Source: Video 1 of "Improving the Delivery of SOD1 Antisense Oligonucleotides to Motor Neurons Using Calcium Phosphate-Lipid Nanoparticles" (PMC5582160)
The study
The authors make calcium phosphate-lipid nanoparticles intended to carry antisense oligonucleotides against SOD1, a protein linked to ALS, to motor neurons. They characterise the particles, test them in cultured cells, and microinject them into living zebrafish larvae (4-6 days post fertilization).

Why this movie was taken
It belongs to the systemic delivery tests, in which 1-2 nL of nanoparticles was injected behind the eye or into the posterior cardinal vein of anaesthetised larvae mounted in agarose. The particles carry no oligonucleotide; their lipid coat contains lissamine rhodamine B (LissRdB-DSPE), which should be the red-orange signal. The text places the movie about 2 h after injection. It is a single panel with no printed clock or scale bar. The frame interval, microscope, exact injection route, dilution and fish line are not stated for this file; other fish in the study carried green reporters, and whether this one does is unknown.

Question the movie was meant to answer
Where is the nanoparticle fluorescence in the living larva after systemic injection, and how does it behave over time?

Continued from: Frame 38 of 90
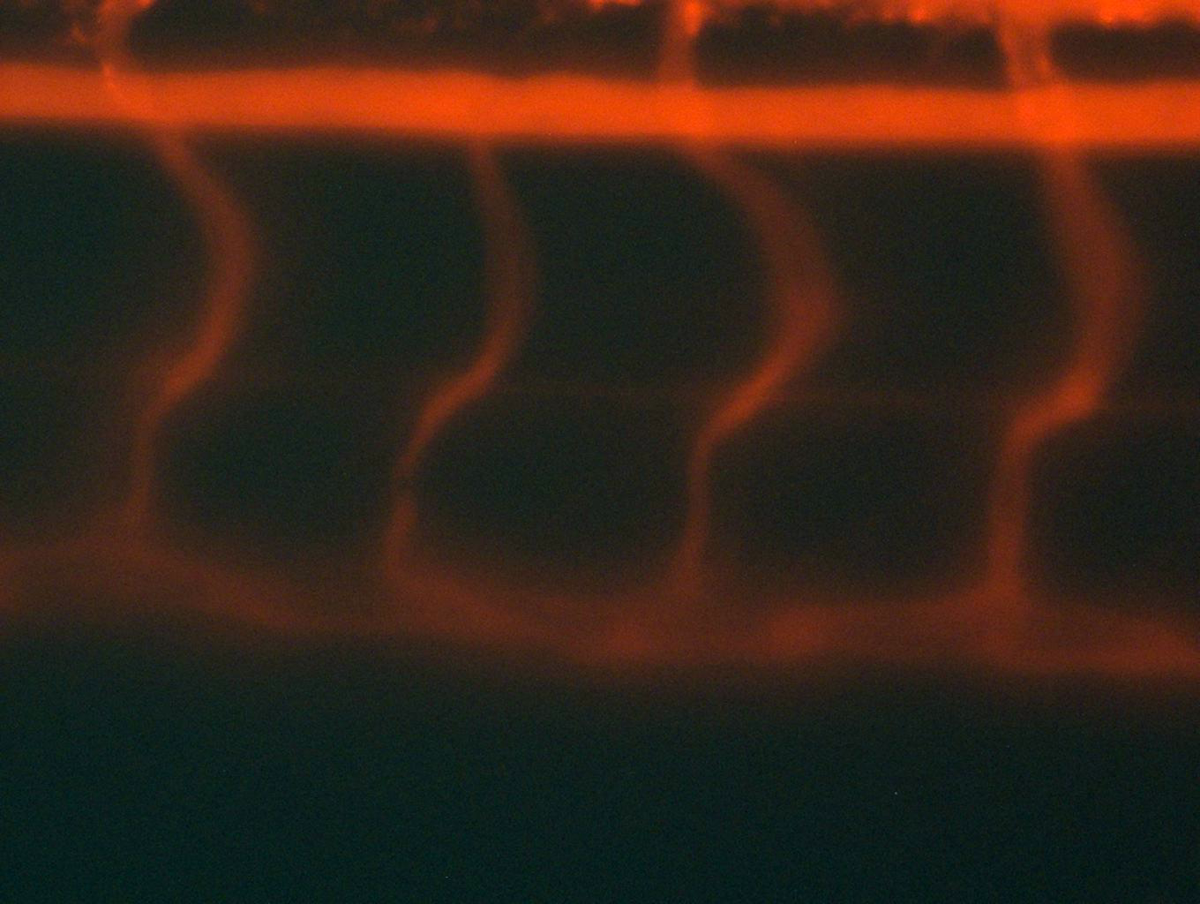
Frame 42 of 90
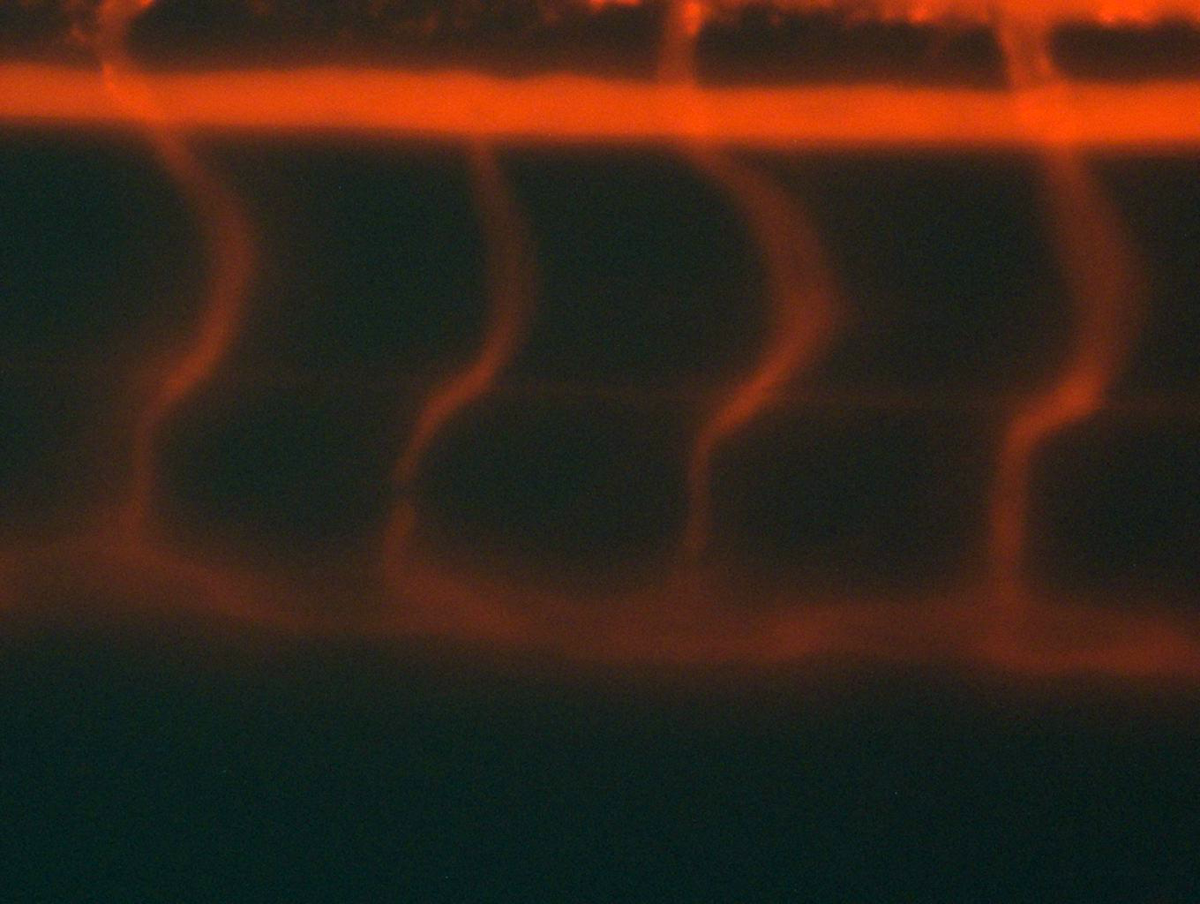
The dorsal anastomotic vessel is probably carrying blood cells from the artery's side toward the widest vein. A band of dimmer plasma spreads in that direction over successive views and erases a bright pocket that had lain near the neighbouring vein's junction. A brighter patch farther along, before the widest vein, fades only slightly and keeps its place, so it is probably a local vessel feature. I cannot separate single cells in so wide a vessel.

The vein on the artery's far side passes another cell: its gap crosses the mid-trunk bend and continues as a shadow almost to the aorta. The vein between the artery and the widest vein stays open through its bend. Its plasma column now fades just before joining the anastomotic vessel, perhaps as another cell enters, but one faint dimming cannot establish that.

In the presumed artery the break is sharper than before, still at essentially the same site, as a lodged cell jostled in place would be. The rhodamine-lipid label shows no new spread into muscle.

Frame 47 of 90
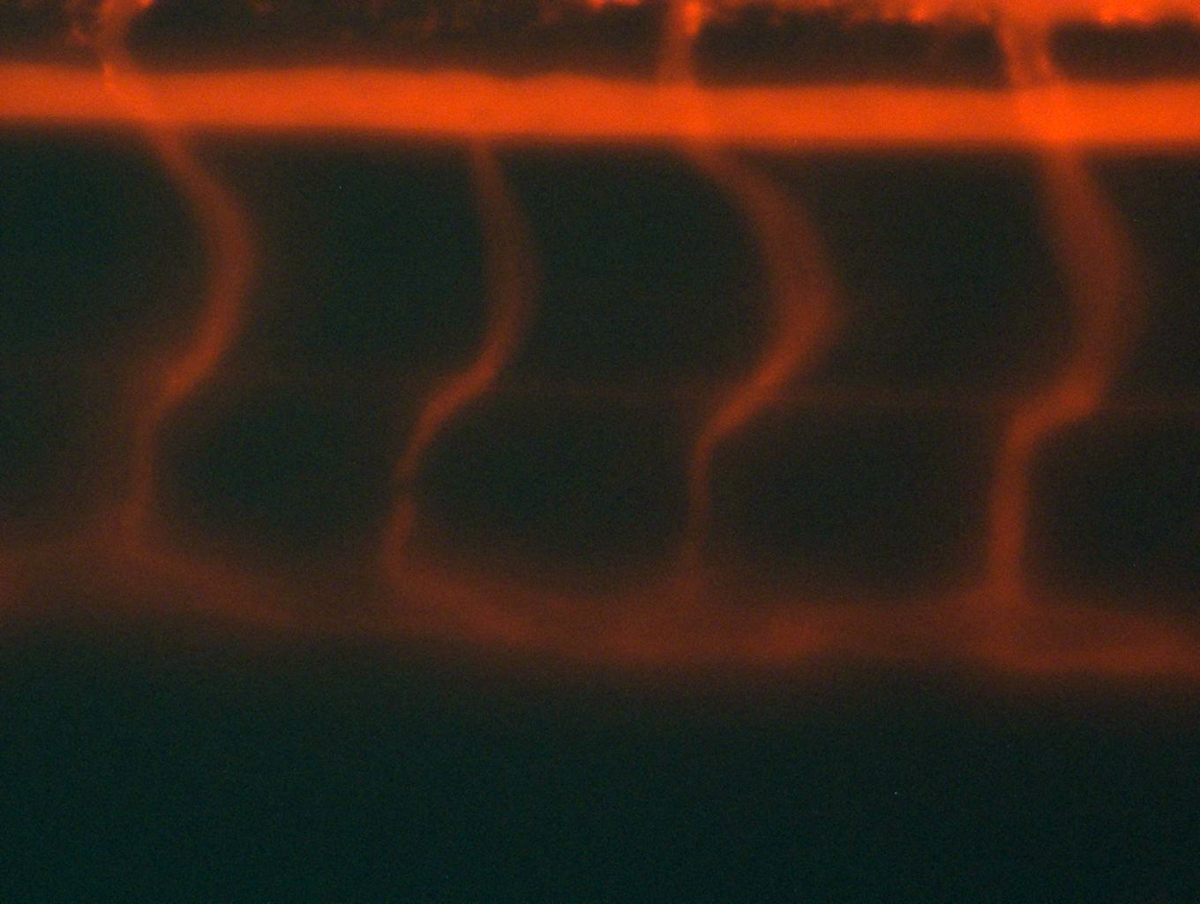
The presumed intersegmental vein between the artery and the widest vein has probably carried another blood cell ventrally. The fading I noted where this vein leaves the dorsal anastomotic vessel becomes a distinct plasma-excluding gap in its narrow dorsal half. The gap creeps toward the mid-trunk bend over three views, advances farther in the next, then passes the bend as a faint shadow while labelled plasma rejoins behind it. Its position shifts progressively in one direction, which is good evidence for venous drainage and supports my guess that a cell was entering. The slow start suggests a cell squeezing through a lumen about its own width; in the zebrafish trunk, red cells transiently block the narrow vessels they deform through [PMC5747476]. A new dimming near the anastomotic junction suggests that the next cell is already entering.

The presumed artery's break stays at its site throughout, so a lodged cell remains likely there. Rhodamine-lipid label still fills the plasma, the ventral clumps stay put, and the muscle gains no signal.

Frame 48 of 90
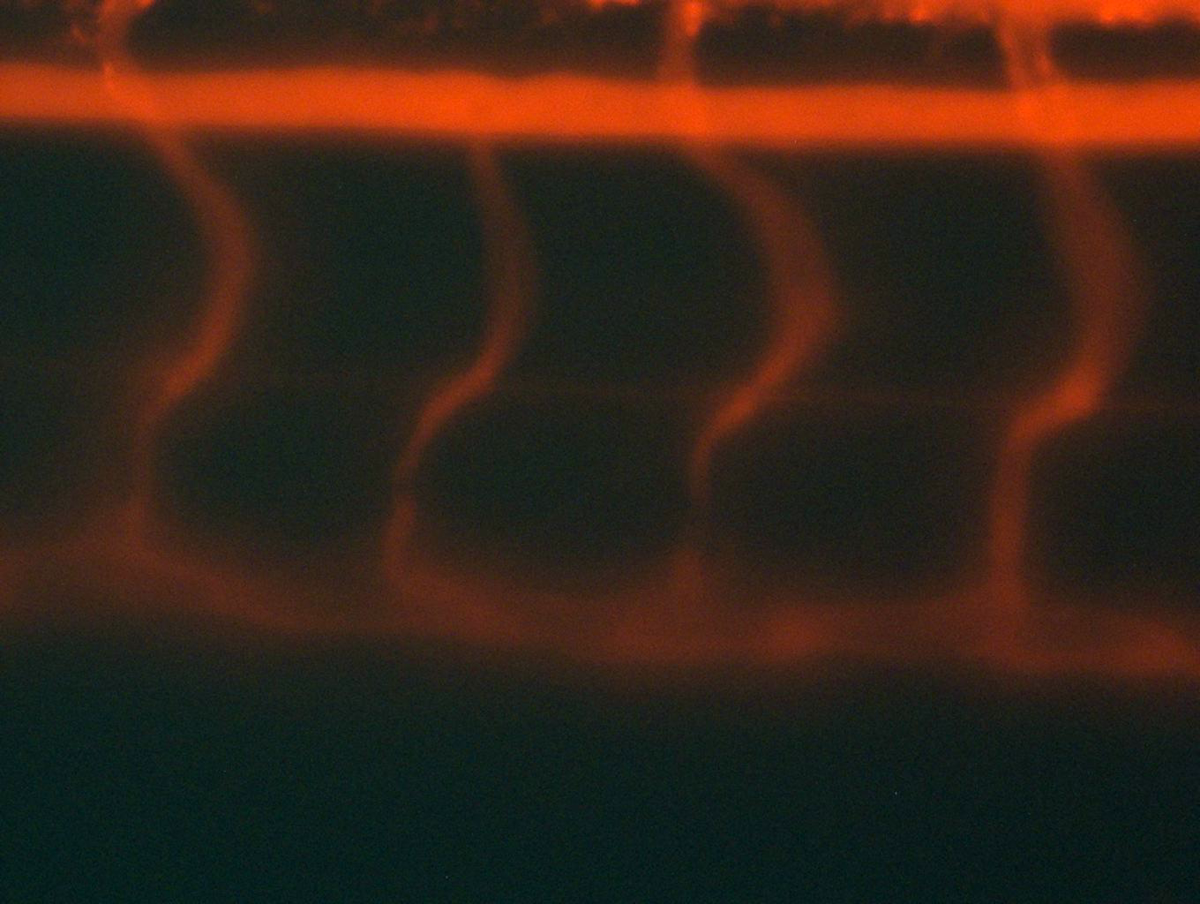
The presumed intersegmental vein between the artery and the widest vein has probably admitted another blood cell close behind the last. The dimming already present near the anastomotic junction is now a clear gap in the narrow dorsal half, slightly closer to the mid-trunk bend, with labelled plasma on the anastomotic-vessel side and still filling the bend ahead. Plasma on both sides suits a cell filling the narrow lumen better than loss of label or a collapsed vessel. The earlier cell has not swung back: its faint shadow still lies beyond the bend and has crept a little farther ventrally. Both cells now move slowly together, as expected if a cell squeezing through the narrow half slows the whole column.

The presumed artery's break is fainter but in the same place, within its usual flicker, so a lodged cell remains the best reading. Rhodamine-lipid label otherwise stays in plasma and in the ventral clumps, with no new signal in muscle.

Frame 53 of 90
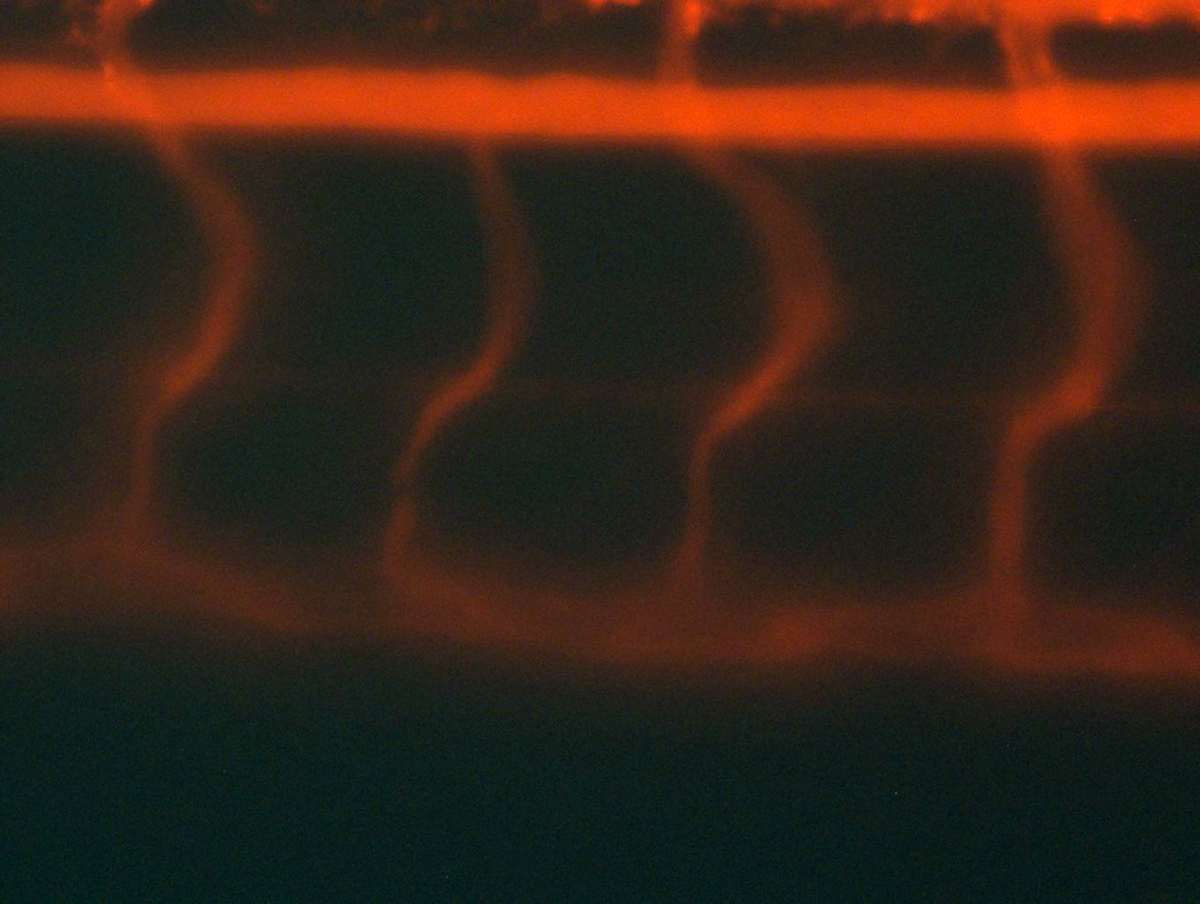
The presumed intersegmental vein between the artery and the widest vein has probably passed two blood cells in single file. The plasma-excluding gap lengthens in the narrow dorsal half and then resolves into two short gaps with a little labelled plasma between them. Meanwhile the earlier cell's shadow beyond the bend only creeps. In the next view the dim stretch has reached the mid-trunk bend with labelled plasma filling in behind; the dorsal column is then continuous, and faint shadows move on through the ventral half. This confirms the ventral direction. Cells slowing together and then clearing together suggest that those in the narrow half limit flow along the whole vessel.

The presumed artery's break has sharpened again without moving, so its earlier fading was not clearance; a lodged cell still fits. Rhodamine-lipid label otherwise still fills the plasma and marks the stationary ventral clumps, with no visible spread into muscle.

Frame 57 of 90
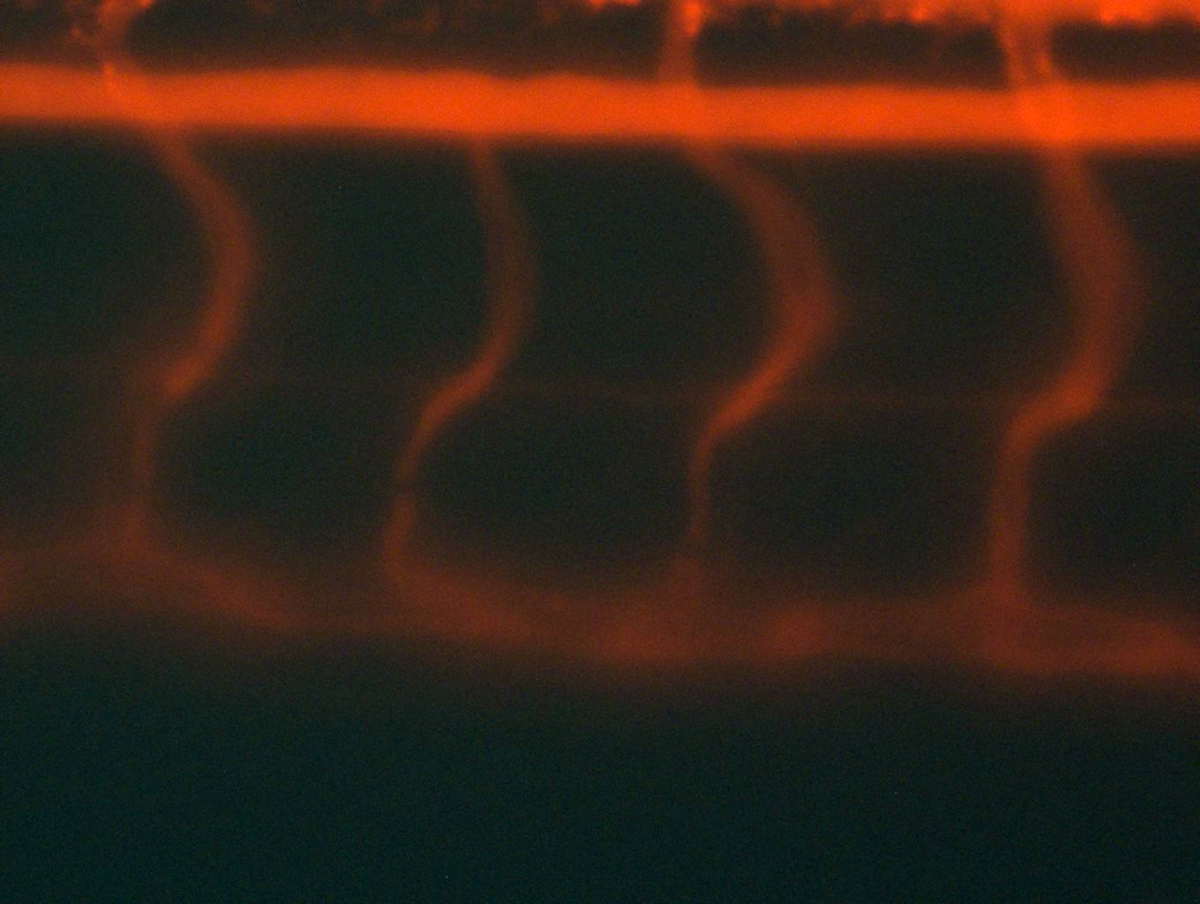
The presumed intersegmental veins are probably still taking in blood cells from the dorsal anastomotic vessel, now in more than one segment. In the vein between the artery and the widest vein, the lumen stays open at the bend, but its labelled plasma thins and breaks up near the anastomotic junction, leaving a distinct gap there in the current frame, as expected if the next cell has entered. The vein on the far side of the artery now has a dim dorsal half, with its plasma column ending abruptly at the bend, so a cell may be held there.

The widest vein dims just dorsal to its bend for a single view and then refills. A cell can probably pass faster in this roomier lumen, though one view gives no direction.

The presumed artery's break stays near the anastomotic vessel, as a lodged cell would. Rhodamine-lipid label still fills the plasma and marks the stationary ventral clumps, with no visible spread into muscle.

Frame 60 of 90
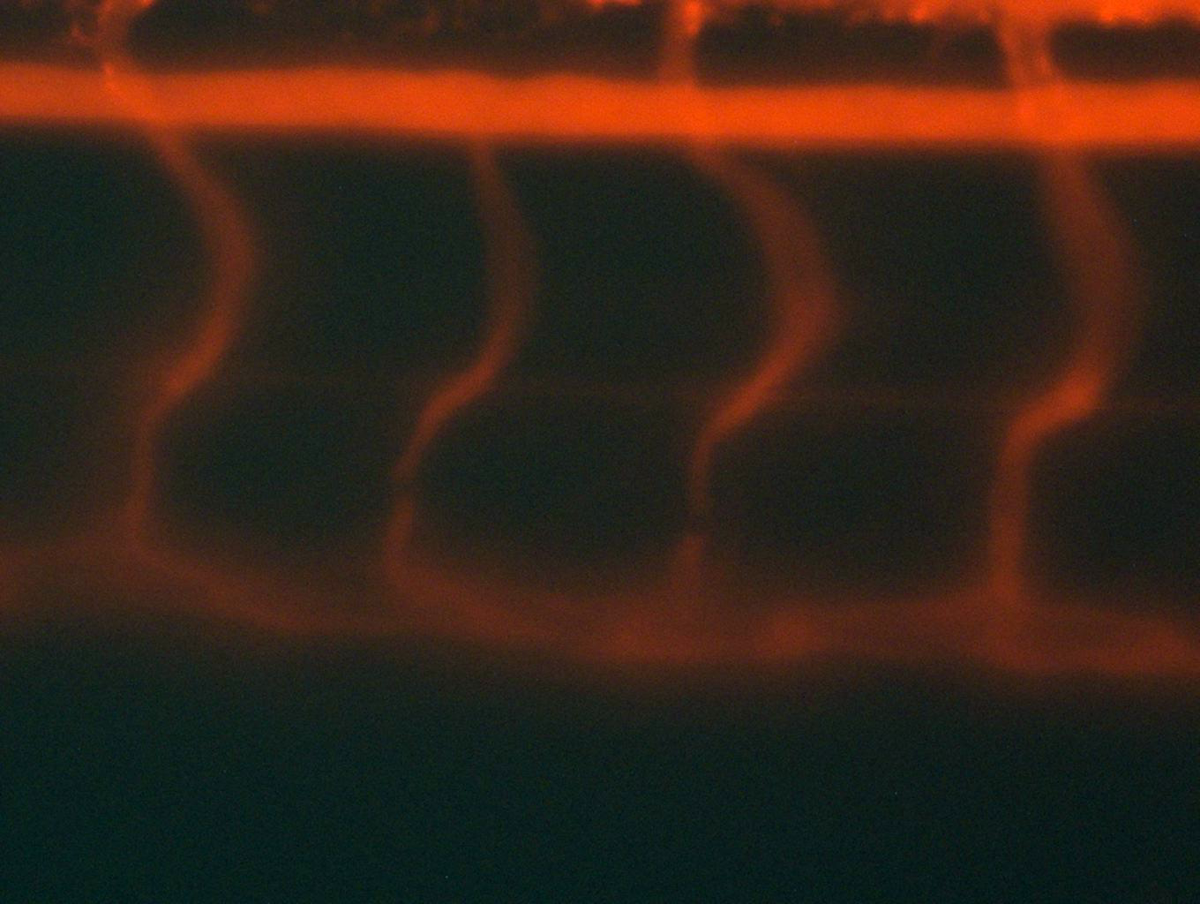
The presumed intersegmental vein between the artery and the widest vein is probably carrying the newly entered blood cell slowly ventrally. The gap near the dorsal anastomotic vessel sharpens, with labelled plasma on both sides. It takes one clear step toward the mid-trunk bend and then only creeps, advancing almost its own length in all. A slow start fits a cell squeezing into a lumen about its own width, as in the earlier passages, but without further advance a temporary lodging is equally possible.

The vein on the far side of the artery refills through its bend by the next view, dims again dorsally for one view, then is continuous. The suspected cell there was therefore not lastingly held, although I did not see it move ventrally.

The presumed artery's break persists at the same site, still probably a lodged cell. Rhodamine-lipid label remains in plasma and in the stationary ventral clumps, with no visible spread into muscle.

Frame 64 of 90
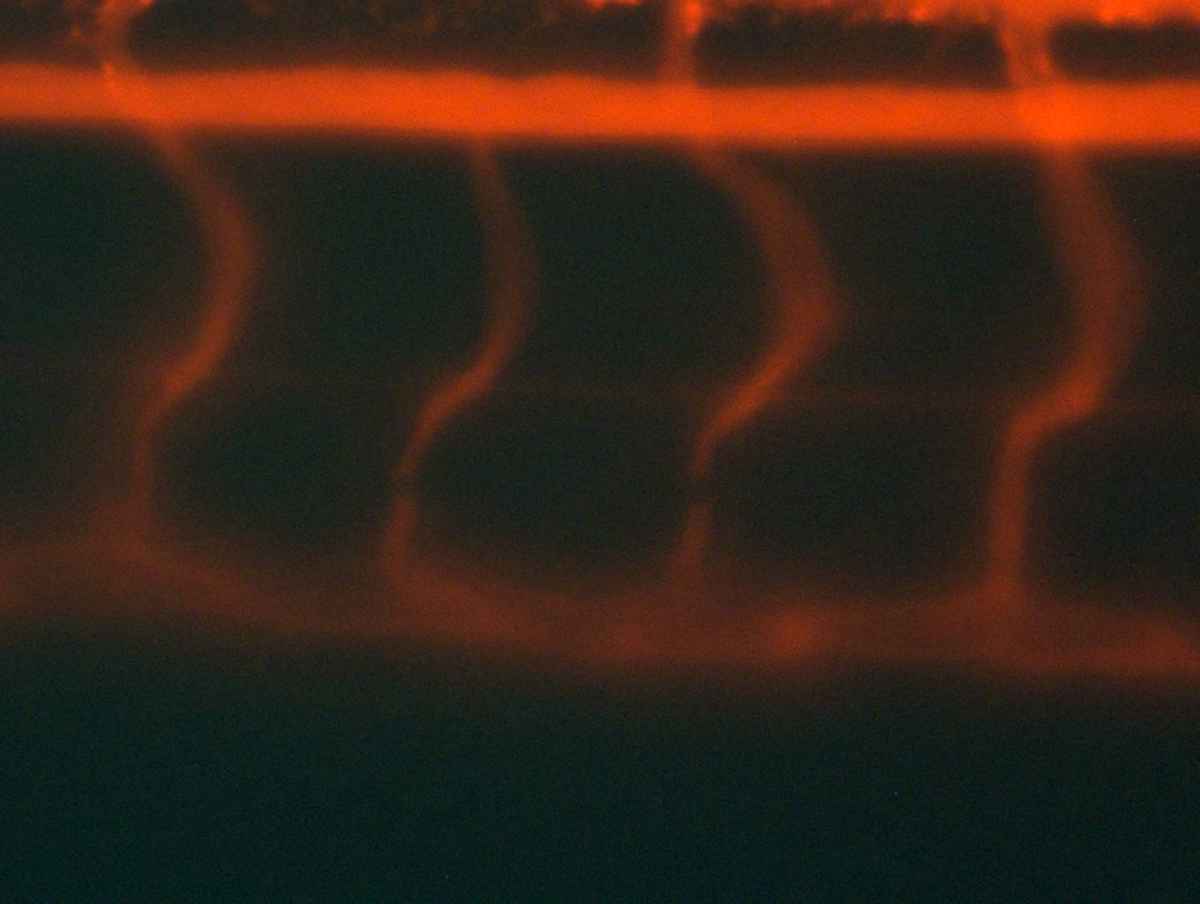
The presumed intersegmental vein between the artery and the widest vein is probably moving its blood cell ventrally again. The plasma-excluding gap is almost still at first, then creeps a little in every view, advancing about its own length toward the mid-trunk bend. Labelled plasma lengthens behind it on the anastomotic-vessel side, as expected if cell and plasma advance together along a lumen about one cell wide. This makes the lasting lodging I left open unlikely. A gradual, one-way creep suggests wall friction that eases as the cell deforms or the pressure difference rises, but the sampling cannot link it to heartbeats. The cell has not yet reached the bend.

The presumed artery's break sharpens without travelling, so the same pressure-driven circulation still leaves it in place, as expected for a lodged cell.

Rhodamine-lipid label persists in plasma and in the stationary ventral clumps, with no visible spread into muscle.

